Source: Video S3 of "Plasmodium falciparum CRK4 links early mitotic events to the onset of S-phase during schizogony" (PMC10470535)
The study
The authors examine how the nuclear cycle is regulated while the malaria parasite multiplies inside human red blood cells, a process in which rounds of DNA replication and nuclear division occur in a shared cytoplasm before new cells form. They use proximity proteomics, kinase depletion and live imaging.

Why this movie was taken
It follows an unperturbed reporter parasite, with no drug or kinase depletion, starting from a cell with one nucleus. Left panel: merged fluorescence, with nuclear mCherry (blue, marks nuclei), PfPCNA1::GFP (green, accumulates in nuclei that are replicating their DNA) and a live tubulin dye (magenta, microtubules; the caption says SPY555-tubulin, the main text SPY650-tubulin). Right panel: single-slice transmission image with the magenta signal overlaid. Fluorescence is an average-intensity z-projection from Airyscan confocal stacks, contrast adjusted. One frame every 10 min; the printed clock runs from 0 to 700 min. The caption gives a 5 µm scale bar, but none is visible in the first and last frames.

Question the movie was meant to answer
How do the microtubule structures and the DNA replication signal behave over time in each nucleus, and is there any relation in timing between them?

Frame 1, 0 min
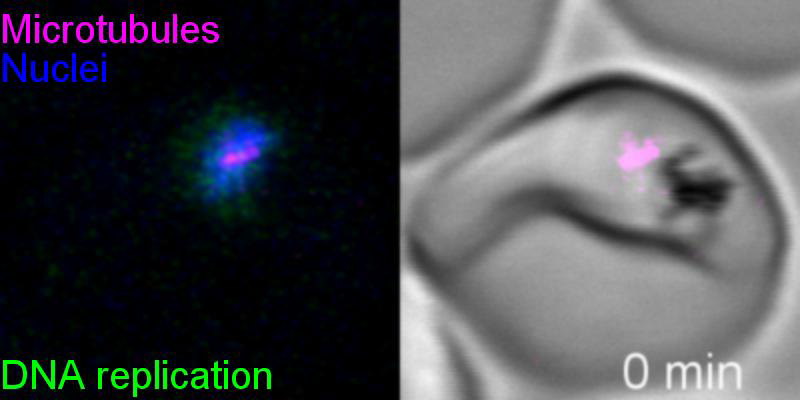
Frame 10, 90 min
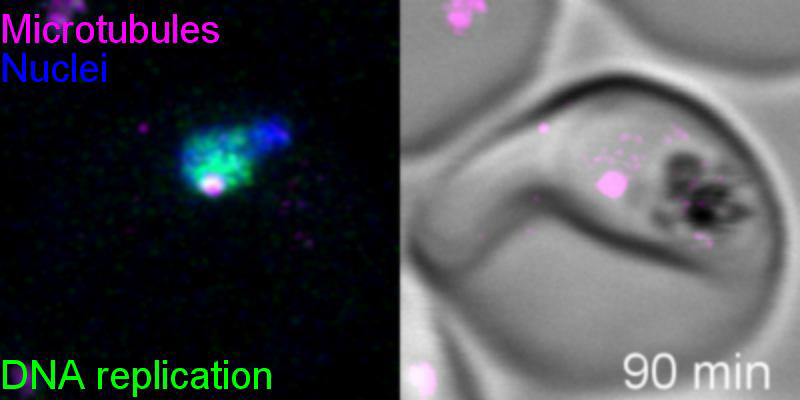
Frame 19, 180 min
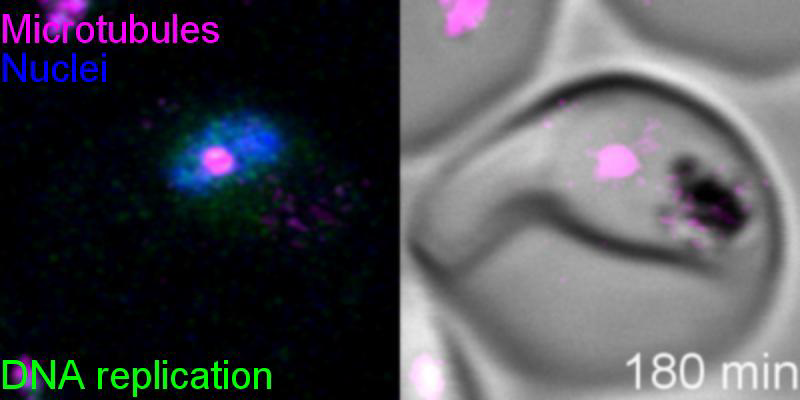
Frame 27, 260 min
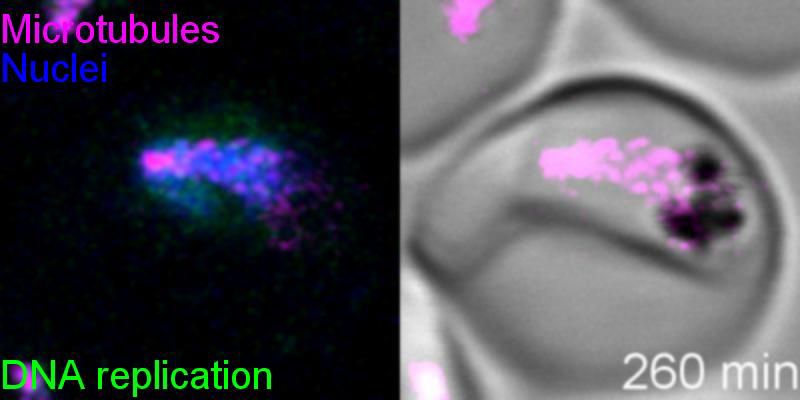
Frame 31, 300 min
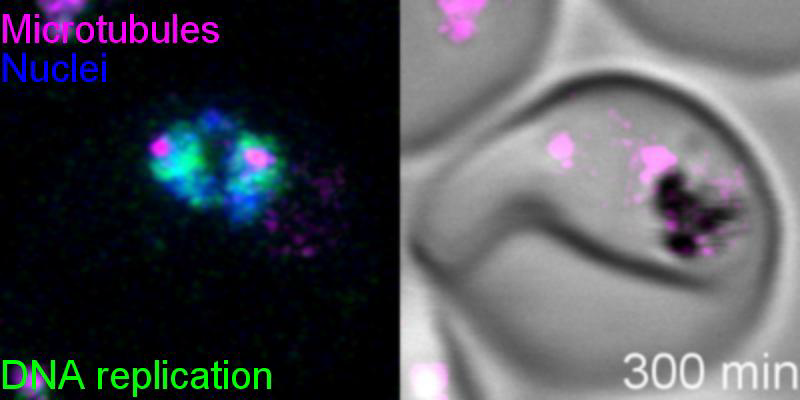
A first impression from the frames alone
Hemispindle collapse and S-phase entry occur as one switch, so an early spindle forms before DNA is replicated. Seen: the extended array collapses to one compact focus in the same 10 min interval in which PfPCNA1 enters the nucleus (70 to 80 min), and again in both sisters (280 to 290 min). The focus stays compact and grows through S phase. In the clearly resolved cycles no long array overlaps strong PfPCNA1. Known: in textbook cycles spindle assembly follows S phase. Inference: one upstream activity, for example a cyclin-dependent-like kinase, may both fire replication and reorganise nuclear microtubules. The order is not fixed: compaction may lead by one frame (430 to 440 min), and at 550 min one nucleus loads clamp while its microtubules are still patchy.

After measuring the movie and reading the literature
Spindle reshaping coincides with start of DNA copying
In one malaria parasite, all three clearly separated nuclei shrank their long microtubules to a small spot in the same 10-minute step in which they began copying DNA, a result that the source paper already plots and publishes for this same cell.

What could not be tested comes first. This movie has a frame every 10 min and no perturbation, so it cannot show order within an interval or cause, and neither companion movie has a replication marker.

The timing itself is real. In the one cell filmed, all 3 of 3 clearly resolved nuclei lost an extended microtubule array and gained nuclear PfPCNA1, the replication clamp, in the same 10 min interval. In the first nucleus, between 70 and 80 min, the longest microtubule object shortened from 75 to 26 pixels as bright GFP area rose from 0 to 1555 pixels. Measured separately, the two sisters went from 78 to 28 and from 71 to 22 pixels between 280 and 290 min, with GFP area rising from 0 to about 1600 pixels in each. The sisters switch together, so these are two independent moments. The focus then stays compact and grows.

Several measurements are less tidy. Tubulin is as dim at 60 min as at 80 min, one of eight earlier frames is already short, and a rule for sustained compaction depends on its cut-off. In the third generation two of four nuclei fit within about a frame. The two on the right show bright spots at 440 min without strong PCNA; these fade, and compact foci with PCNA appear later, at about 480 and 510 min. Remnant poles of the preceding spindle are the likelier explanation, but nuclei overlap and I do not count these. In the depleted movie a tubulin mass persists, and in the rescued one an array becomes a focus, though a simple length threshold did not separate the two.

The paper reports the finding as its main result, from this very cell (Figure 4A, B) and ten events (Figure 4C). It also ran the tests the reader proposed: rearrangement continues under aphidicolin, replication starts under paclitaxel, and both depend on PfCRK4. Its model has PfCRK4 directing both in parallel. The nearest other paper I opened, PMC8473725, had described hemispindle collapse to a compact early spindle with two centrin foci.

So a shared trigger is supported, on the authors' perturbations, for early cycles. 'One switch' is stronger than the data: aphidicolin-treated events scatter by up to roughly 60-80 min by eye. That the focus is a bipolar spindle is inferred. Only the loose third-generation timing is left as new, and this movie cannot settle it.

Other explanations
1. Two processes on separate timers that both need PfCRK4 and often align: about 9%. For: scatter in Fig 4G and later nuclei. Against: tight timing in 3 of 3 resolved nuclei.
2. Replication causes the collapse: about 4%. Against: rearrangement under aphidicolin; but PCNA still loads there, so an initiation step before bulk synthesis is not excluded.
3. Collapse licenses replication: about 4%. For: compaction may lead by a frame at 430-440 min. Against: replication with aberrant microtubules under paclitaxel.
4. Focus or end-on projection artefact: about 3%. For: single-frame dips at 40 and 60 min. Against: compact state persists over 100 min and occurs in both sisters at once.

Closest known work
PMC10470535 (opened; source): same cell, same coincidence, same interpretation, plus the proposed perturbations. Left as new: only the untidy third-generation timing, which is unresolved.
PMC8473725 (opened by keyword passages), nearest other paper: hemispindles collapse to a compact early spindle with two centrin foci; links plaque duplication to S-phase onset as a hypothesis; no replication marker in the passages read.
PMC13408688 (opened by keyword passages): nuclei compete for replication factors and PfCRK4 may mark or instruct entry; no microtubule timing in the passages read.
PMC11148040, PMC5510908 (seen in search only, not opened): Toxoplasma Crk kinases.

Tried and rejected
Total tubulin as the collapse marker: also dips at 60 min. Sustained-compaction rule: depends on cut-off. Whole-cell length after 400 min: nuclei merge; local windows still pick up neighbours. Length threshold in Videos S1 and S2: does not separate depleted from rescued.

